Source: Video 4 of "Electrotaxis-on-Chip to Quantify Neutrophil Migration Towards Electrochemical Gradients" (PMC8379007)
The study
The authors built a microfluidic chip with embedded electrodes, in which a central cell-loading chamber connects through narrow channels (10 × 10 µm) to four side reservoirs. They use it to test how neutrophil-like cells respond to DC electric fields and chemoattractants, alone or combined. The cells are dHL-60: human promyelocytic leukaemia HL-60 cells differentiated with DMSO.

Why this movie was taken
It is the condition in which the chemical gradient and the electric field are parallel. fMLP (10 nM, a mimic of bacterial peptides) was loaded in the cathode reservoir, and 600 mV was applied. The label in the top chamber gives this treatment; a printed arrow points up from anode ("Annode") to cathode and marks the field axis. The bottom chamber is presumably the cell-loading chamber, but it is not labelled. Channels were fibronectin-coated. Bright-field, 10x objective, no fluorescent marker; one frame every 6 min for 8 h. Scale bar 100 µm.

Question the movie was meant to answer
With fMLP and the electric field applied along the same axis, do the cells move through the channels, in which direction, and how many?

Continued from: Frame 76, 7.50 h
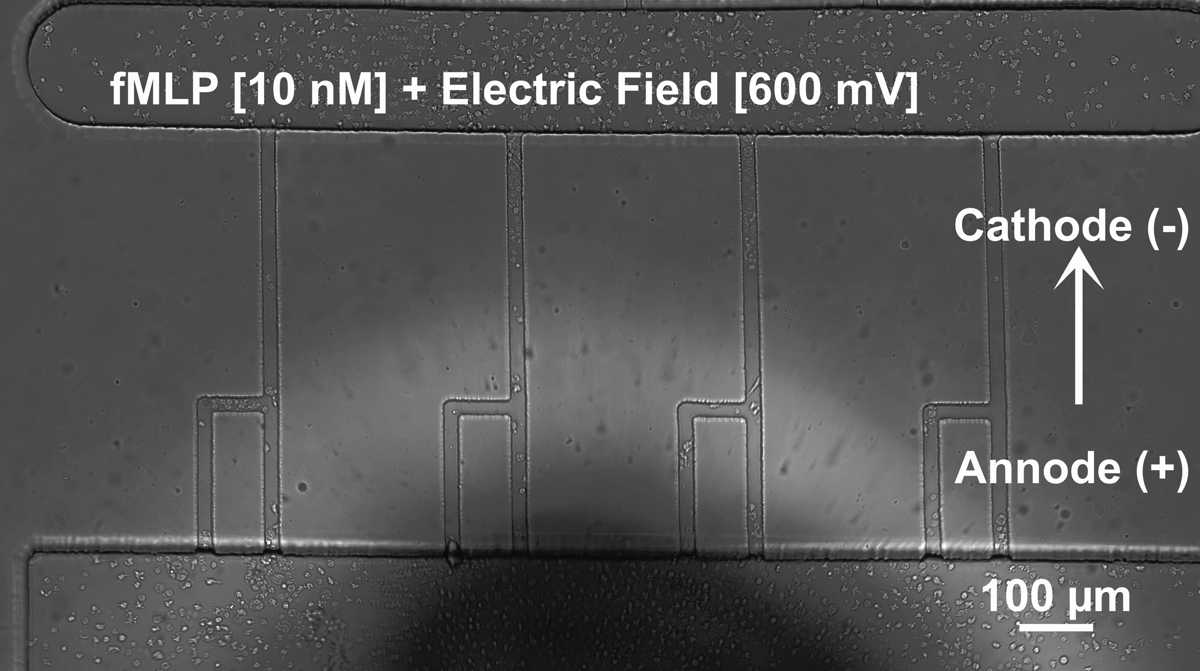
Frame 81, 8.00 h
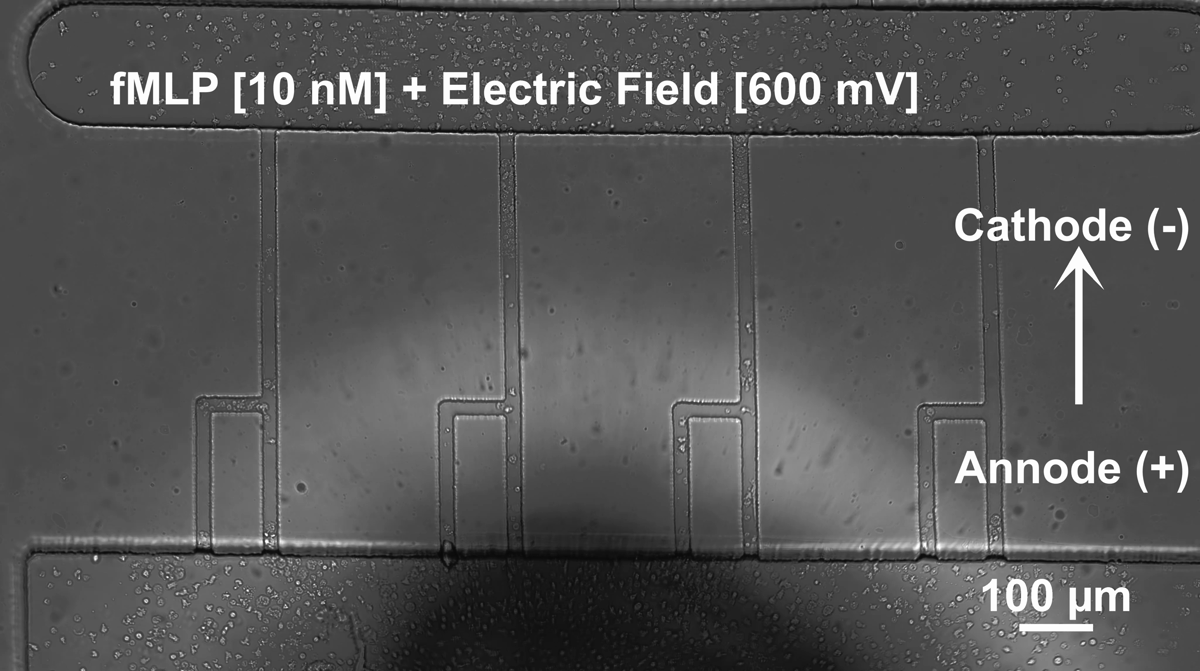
At eight hours the dHL-60s still crawl toward the cathode and fMLP source, mostly as single cells, so polarity and directional bias outlast the large waves. In the leftmost straight entrance, a stretched cell covers about 70 µm by 7.60 h, and two others leave the mouth and climb about 65 µm between 7.70 and 7.80 h. Another, just above the junction at 7.80 h, has climbed about 75 µm by 7.90 h and then apparently joins slow round cells higher up. These speeds, about 11–15 µm/min if identities hold, match the first hours, so the best crawlers show no clear fatigue.

Bright rounded cells pack that entrance's mouth, and the stretch above empties. They may obstruct entry, since the chamber behind them is still crowded. The cross-arm stays packed as crawlers pass its junction, probably reflecting poor polarity or mutual adhesion, and round cells still fill the reservoir ends of the second and third channels.

Across the movie, visible traffic is overwhelmingly cathodeward. The unlabelled two thirds of the reservoir rises from about 40 to about 185 cells, with little gain in the last hour, but this count cannot separate the cues without single-cue controls.

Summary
The dHL-60s probably crawl by extending an actin-rich front and contracting the rear with myosin. In other work, fMLP-FPR1 signalling and electric fields can both orient this machinery. At 0 h most visible cells are in the lower chamber, with some in the side branches, a pack near the top of the third channel, and some in the cathode reservoir. By 1 h many are elongated and moving cathodeward, by straight and bent routes. From about 1.2 to 5 h they travel in repeated groups, often at 5–15 µm/min if identities hold between six-minute frames; DMSO-differentiated dHL-60s elsewhere average about 7 and reach 24 µm/min toward fMLP (PMC7804120). The lower chamber gains cells from about 2.6 h and stays crowded to 8 h. A slow rounded cluster climbs the leftmost side branch and packs its cross-arm from about 4.2 h. Cells also pack the reservoir ends of the second and third channels. By 6 h the leftmost and fourth shared channels are nearly empty, although supply has not fallen. Single fast crawlers persist to 8 h.

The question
Mostly. Yes, the cells move through the channels, and visible traffic is overwhelmingly toward the cathode and fMLP source. The groups passing junctions at 1.0–1.6, 2.4–3.3 and 4.6–5.0 h show this best. Stationary neighbours argue against bulk flow carrying everything. How many can be answered only in part: in the unlabelled two thirds of the reservoir the count is about 40 for two hours, then about 90 at 3.5 h, 150 at 5 h, 165 at 6 h and 185 at 8 h, a net gain of roughly 145. Cells are undercounted where crowded or under the label, and openings in the far wall could let cells in or out. In the paper's field-alone movie cells also enter from the loading side and climb toward the cathode, with a much smaller rise along the visible edge of the reservoir. Its loading differs and no fMLP-alone movie was available, so the share of each cue remains open.

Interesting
1. Cells arrive in pulses, most clearly in the third channel (2.2–3.3 h), as the lower chamber begins to fill. The pulses are clear; their cause is not. LTB4 relay could recruit followers, or entry may simply be uneven. Test: block BLT1 or LTB4 synthesis and compare the spacing of tracked cells with random entry.

2. Rounded cells stop in two places: the leftmost cross-arm, filled by a cluster that crept there at 1–2 µm/min while others passed, and the last 100–200 µm before the reservoir in the second and third channels. I am fairly sure of both. Poor polarity, mutual adhesion or damage could explain either, and a flatter gradient or receptor desensitisation the second. Test: image F-actin and a viability dye, stain for FPR1 and CD11b, block β2 integrins, and vary fMLP dose.

3. Cells use the bent route readily, sometimes as fast as the straight one. Cues weaker along the longer path may thus still suffice, or confinement may sustain persistence; I am moderately sure of the use, unsure of the cause. Test: model the field, map the gradient with a fluorescent tracer, and track route choice under each cue alone.

